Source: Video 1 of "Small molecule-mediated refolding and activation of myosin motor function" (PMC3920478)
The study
The authors work with purified proteins and ask how EMD 57033 affects the myosin motor: where it binds, and what it does to ATP turnover, to actin filament movement and to myosin that has been exposed to heat stress.

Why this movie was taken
It is an in vitro motility assay, with no cells. A flow cell surface is coated with a lawn of β-cardiac myosin (the methods describe a porcine preparation), which is not itself visible. Fluorescently labelled actin filaments on this lawn are the bright rods and threads on black. The myosin appears to be the heat-treated preparation, filmed before EMD 57033 is added; Video 2 shows the same lawn three hours after adding 10 µM compound. The exact heating and ATP conditions of this clip are not stated. Motility assays were done at 20°C on an inverted fluorescence microscope. One panel, 100 frames, about 0.3 s apart; the printed clock runs from 00:00.003 to 00:29.703 (about 30 s). Scale bar 0.02 mm (20 µm).

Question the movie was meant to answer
How do actin filaments behave over time on this myosin surface without the compound?

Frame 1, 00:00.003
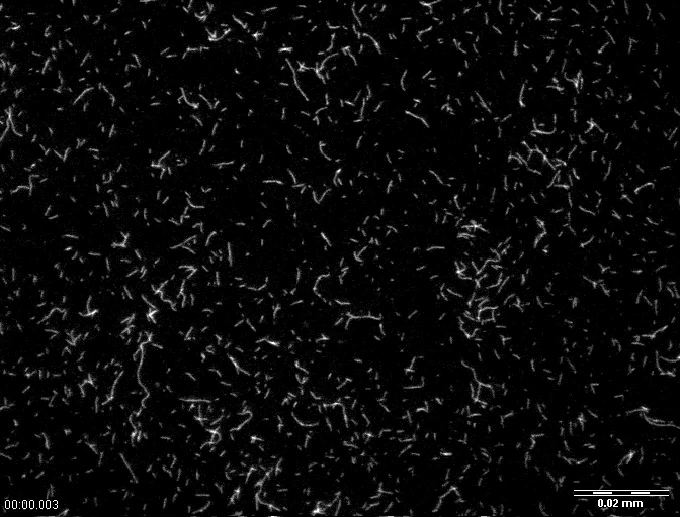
The working parts here are two purified proteins: β-cardiac myosin, fixed to the glass as an unseen lawn, and fluorescent actin filaments lying on top. In a healthy assay, each myosin head binds actin, swings its lever arm as it releases phosphate and ADP, then lets go when fresh ATP binds. Many heads doing this out of step push a filament along its axis, and the filament's polarity sets the direction. Heat-damaged heads can fail in two ways: they may stop binding productively, or they may grip actin without releasing it and act as tethers against any heads that still work. The clip asks how much transport such a lawn supports without EMD 57033.

At this moment the surface holds a dense population of actin. Most filaments are rods about 1–3 µm long, pointing in all directions, with a few longer threads, one winding for roughly 20 µm. They look sharp along their length, so they are probably held close to the surface by myosin rather than drifting in solution. Actin is stiff over many micrometres, so the tight bends and kinks suggest attachment at several points, although overlapping filaments could mimic some of them. A single frame cannot distinguish gliding from stalled filaments; displacement over the next seconds will.

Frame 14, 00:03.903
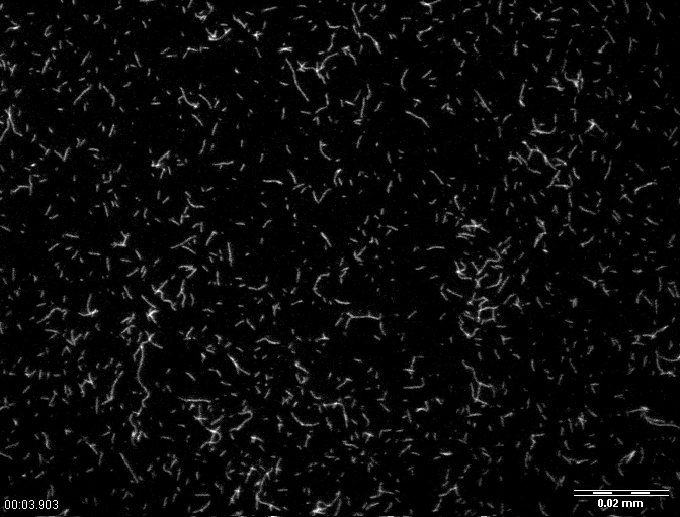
The lawn holds most of its actin with almost no transport. Over 3.9 s the winding 20 µm thread keeps every bend, and of nearly 300 isolated rods that can be followed, half shift by less than about 0.03 µm. Reported speeds for working β-cardiac myosin vary with conditions, from about 0.2 µm/s for porcine myosin on bare actin (PMC6282072) to above 2 µm/s for sheep ventricular myosin on regulated filaments (PMC12109978). Even the slowest of these would have carried most rods most of a micrometre by now.

The motors are not all silent, however. One short rod near the edge of the field runs about 0.9 µm along its own axis in under 3 s, roughly 0.35 µm/s, before it meets a neighbour. That is a normal speed, so a few heads there are probably still cycling.

Actin also exchanges with the solution: a rod about 3 µm long lands on empty surface near 1 s and stays, and at least one bound filament leaves. The simplest reading is that many heat-damaged heads grip actin without releasing it and hold back a minority that work. Very low ATP would look similar, although a run at normal speed makes complete absence of ATP less likely.

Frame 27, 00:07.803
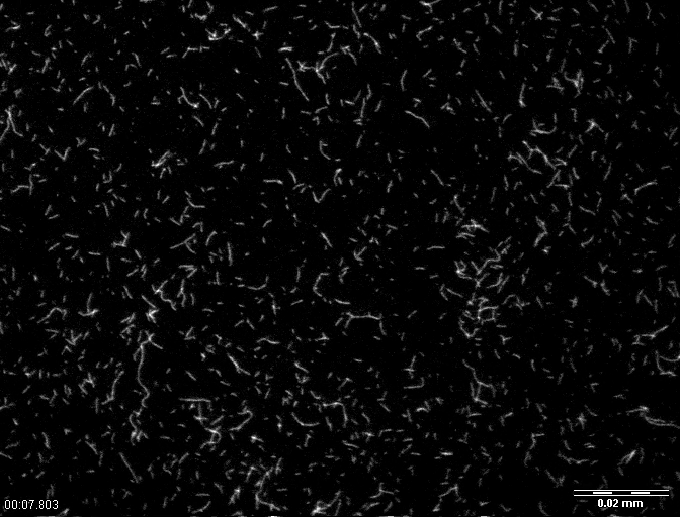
The myosin lawn still holds nearly all its actin, now for almost 8 s. The winding thread keeps its bends and ends, and the typical rod has moved only about 0.05 µm. About 3% of the isolated rods have shifted more than 0.3 µm along their length, and the rod that ran at the start has paused beside its neighbour, so transport is rare and interrupted rather than absent.

The surface can still capture new actin. A free filament lands during this interval on bare surface and stays bound. Capture within moments, followed by no glide, is what an adhesive, poorly cycling lawn would do.

The long filaments show no growing buckles or clear breaks. In other motility assays, active heads pulling against locked ones often bend or sever actin. Their absence here suggests that few heads are generating force, or that attachments are too closely spaced for actin to buckle. Rigor-like binding by damaged heads remains likely, but low ATP would still look much the same.

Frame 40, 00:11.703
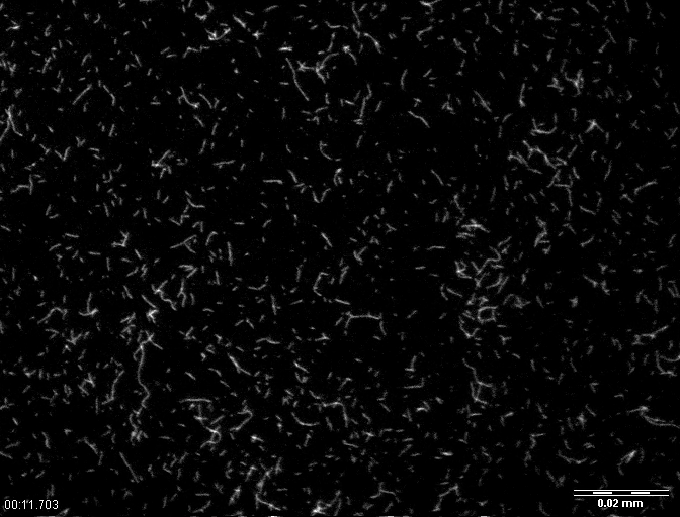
Most actin stays locked through nearly 12 s, but a slow creep is now emerging in a minority of rods. About 9% of the isolated rods have moved more than 0.3 µm along their own axis, while the typical rod has moved less than 0.1 µm. The early runner sets off again after its pause, at about 0.2 µm/s. This stop-and-go pattern suggests working heads pulling until tethers catch, then pulling again once they yield.

Other rods show how loose some attachments are. A rod about 1 µm long swings over to a new position and angle roughly 1.5 µm away, a few filaments land on the lawn, and one long-held rod slowly bows. A rod that swings is probably held at one point, whereas most rods keep their angle and are probably held by at least two. Bowing could come from heads pushing one end against a tether, or from thermal bending between distant attachments.

The lawn therefore binds actin well but transports it poorly, and damaged heads that fail to release remain the likely cause. Low ATP is still possible.

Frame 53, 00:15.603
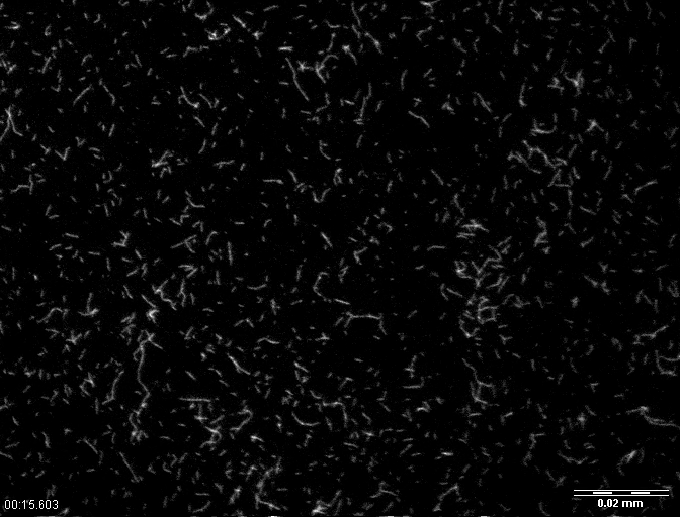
The creep continues while the main scaffold stays fixed: by 15.6 s about one isolated rod in seven has moved more than 0.3 µm along its axis, and the winding thread has not shifted measurably. The motion is mainly lengthwise, several times greater than sideways motion, as expected if heads guide each filament along its own track. A steady creep of about 0.02 µm/s is at least tenfold slower than reported β-cardiac sliding, which fits motors working against heavy drag, though weakly held filaments could also diffuse lengthwise.

Attachment is not permanent for every filament. A short rod that landed about 4 s earlier leaves the surface, another swings to a new angle as if pivoting on one end, and a new filament settles against the lower part of the winding thread. With ample ATP, a healthy head lets go of actin within a fraction of a second, so the many short rods that stay for the whole 15 s are probably held by heads that rarely release, or by enough weakly binding heads that some are always attached.

The filaments look slightly fainter but persist in place, so this is mostly dye bleaching rather than actin leaving the lawn.

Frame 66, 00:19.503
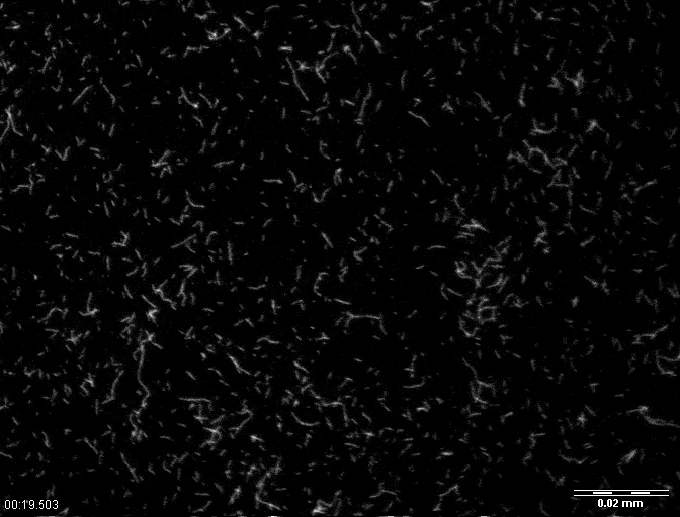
Most of the lawn remains stalled through 19.5 s, while slow lengthwise creep has carried nearly a fifth of the isolated rods more than 0.3 µm. The early runner has come almost to rest again. The thread and most of the clusters' filaments are unchanged.

The creeping rods are scattered among still ones. They head in many directions, so flow in the chamber is unlikely to be dragging them, and they occur in crowded and sparse areas alike. Short rods and longer ones creep about equally often. If only a few heads were locked, short rods would more often escape tethers and glide freely. Their similar behaviour suggests that blocking heads are common across the lawn and that the balance of pulling and holding heads differs locally from rod to rod.

Exchange also continues: several filaments land, including one about 3 µm long beside a cluster, and a loosely held branch swings round to a new angle. Very low ATP could also leave a lawn that creeps, so it remains possible.

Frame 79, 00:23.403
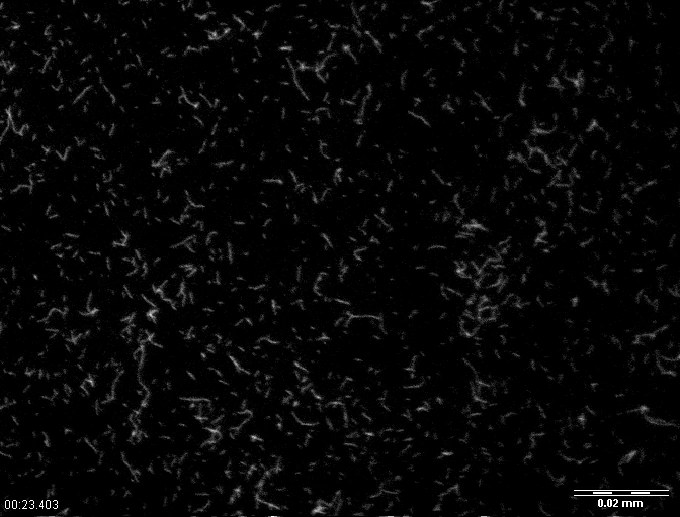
The myosin lawn holds its main pattern through 23.4 s, with little further creep: about a fifth of the isolated rods have now moved more than 0.3 µm along their axes. At least two more filaments land beside existing ones and stay, so actin is still being captured from solution, and the winding thread remains fixed.

The timing makes one other cause less likely. In other motility assays, strong illumination can damage myosin and actin, so that filaments slow, stop or break during filming. Here most actin was already held in the first seconds, creep persists through the illumination, and no clear breakage follows, so the block probably existed before filming. Filaments dim steadily in place as the dye bleaches, and they are also blurred by now, so the faintest rods cannot be scored as detached. Heat-damaged heads holding actin against a few working ones still fit best. ATP shortage would also precede filming, so this interval does not separate the two.

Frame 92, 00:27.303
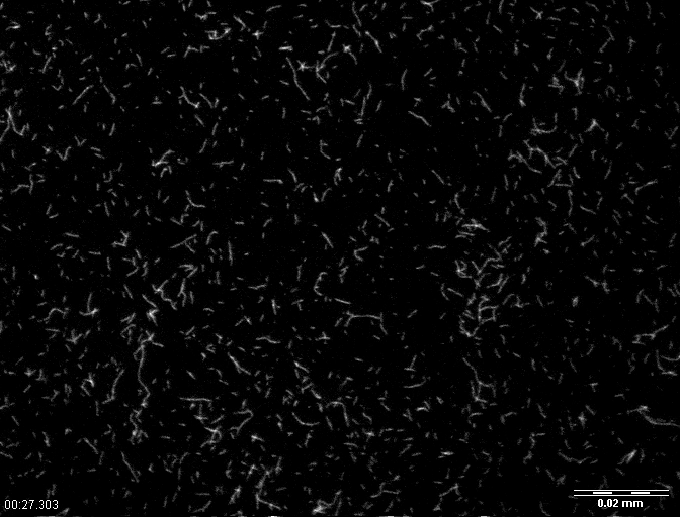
Most actin is still held after 27.3 s, and about a quarter of the isolated rods have now crept more than 0.3 µm along their axes. The rest are nearly still, and the winding thread has not moved.

Focus sharpens abruptly just after 23.4 s and the filaments regain about a tenth of their brightness, then resume fading. Some of the preceding loss was therefore blur, but most was bleaching. The filaments return to sharpness together and in their places, so the held actin lies in a common plane at the surface, as expected if the myosin layer is binding it.

The clearest event is a brief capture: a filament attaches to a small cluster by one end, swings like a pendulum for about 2–3 s and then disappears. Held at one point, actin stays free to swing and is soon lost, which supports the view that the long-lasting rods have several attachments. A short rod also vanishes near the end of the interval.

Fresh ATP would be a useful test: it should release healthy heads stalled in rigor, but not heads that can no longer respond to it.

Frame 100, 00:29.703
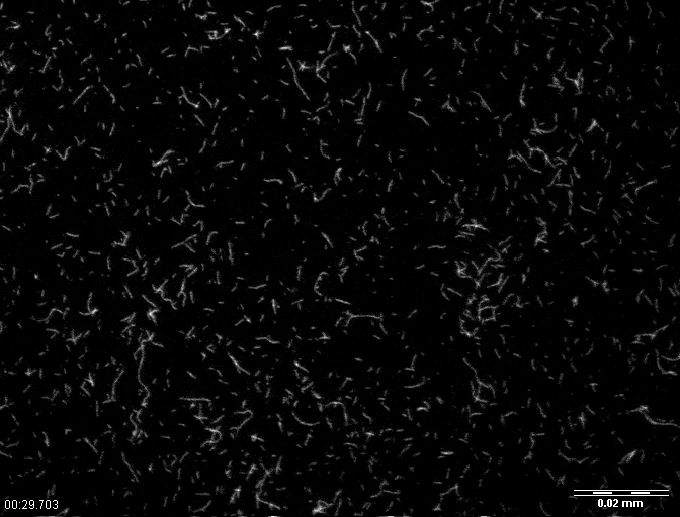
Over the full 30 s the lawn holds most of its actin but still lets a minority slide very slowly. Half of the isolated rods moved less than about 0.12 µm in total, roughly 0.004 µm/s, whereas about a quarter moved more than 0.3 µm along their axes. Many of the latter kept going one way at 0.01–0.03 µm/s, and a few covered about a micrometre or more. In these last seconds little else changes, and the winding thread is where it began.

Motion along the axis, in directions that differ from rod to rod, is what weak motor activity would produce. Lengthwise diffusion of loosely held filaments probably contributes as well. One cause has been missing from the earlier notes: some of the immobile actin could be stuck to unfolded, aggregated myosin or to exposed surface, rather than gripped at the normal actin site of a head. Stillness alone cannot separate this from locked heads.

The clip therefore sets a baseline of strong binding with only residual transport. If filaments on this lawn glide after EMD 57033 under the same ATP conditions, the anchoring must be largely reversible. A matched three-hour wait without compound would be needed to rule out spontaneous recovery.

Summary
This assay has two working parts: β-cardiac myosin fixed to the glass, unseen, and fluorescent actin filaments lying on it. In a healthy lawn, myosin heads bind actin, swing their lever arms as phosphate and ADP leave, and release when ATP binds, so the filament glides along its axis. Here the lawn binds actin strongly but transports it very poorly. At 00:00.003 it holds many rods about 1–3 µm long and a few longer threads. The winding 20 µm thread stays fixed to 00:29.703, and half of the isolated rods move less than about 0.12 µm in that time. A minority creep along their own axes: about 3% have moved more than 0.3 µm by 00:07.803, 14% by 00:15.603, 19% by 00:23.403 and a quarter by the end. The typical steady creep is 0.01–0.03 µm/s, and one rod makes stop-and-go runs at 0.2–0.35 µm/s. Filaments also land, swing and leave. Dimming is mostly bleaching, with some blur that clears just after 00:23.403. Heads that grip actin without cycling, opposing a few that work, are the probable cause, but the clip does not show this directly.

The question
Without the compound, most actin on this surface is held in place for 30 s, and the rest mostly creeps far below normal sliding speeds. Comparing 00:00.003 with 00:29.703 shows the same thread and most rods in place, but also many short rods displaced lengthwise, so the arrest is strong but incomplete. Video 2, filmed three hours after the compound was added, gives a scale: filaments there typically move at about 0.8–0.9 µm/s, while here short-term displacement is near the measuring limit. The cause is answered only partly. In other assays, partly denatured heads that no longer respond to ATP act as obstacles to sliding, and removing or blocking them increases the fraction of moving filaments (PMC6494787). That fits, but low ATP, or actin stuck to aggregated myosin or bare surface, could account for much of the stillness. Complete absence of ATP is harder to reconcile with the stop-and-go runs and one-way creep. Unheated myosin filmed with the same ATP, and a three-hour wait without compound, are needed for comparison.

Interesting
1. A minority of rods creep along their axes, in many directions, while neighbours stay fixed. A few working heads may be pulling against tethers. Confidence is high that the motion is real and mainly lengthwise, moderate that motors drive it, because lengthwise diffusion may contribute. Repeating without ATP, or with a myosin inhibitor, should stop motor-driven creep.

2. Filaments keep landing, and some leave. A filament that attaches by one end near 24 s swings for 2–3 s and is lost, whereas rods with a fixed angle persist. Residence may depend on the number of attachments. Confidence is high for the events, low for the rule, because blur can hide faint rods. Relating dwell time to length and myosin density would test it.

3. The long thread keeps its bends for 30 s, although free actin of this kind would straighten or fluctuate. It is probably pinned at many points. Confidence is high for pinning, low for myosin heads as the pins. Adding fresh ATP, then high salt, and including a myosin-free blocked surface, would help separate ATP-sensitive heads from other binding.

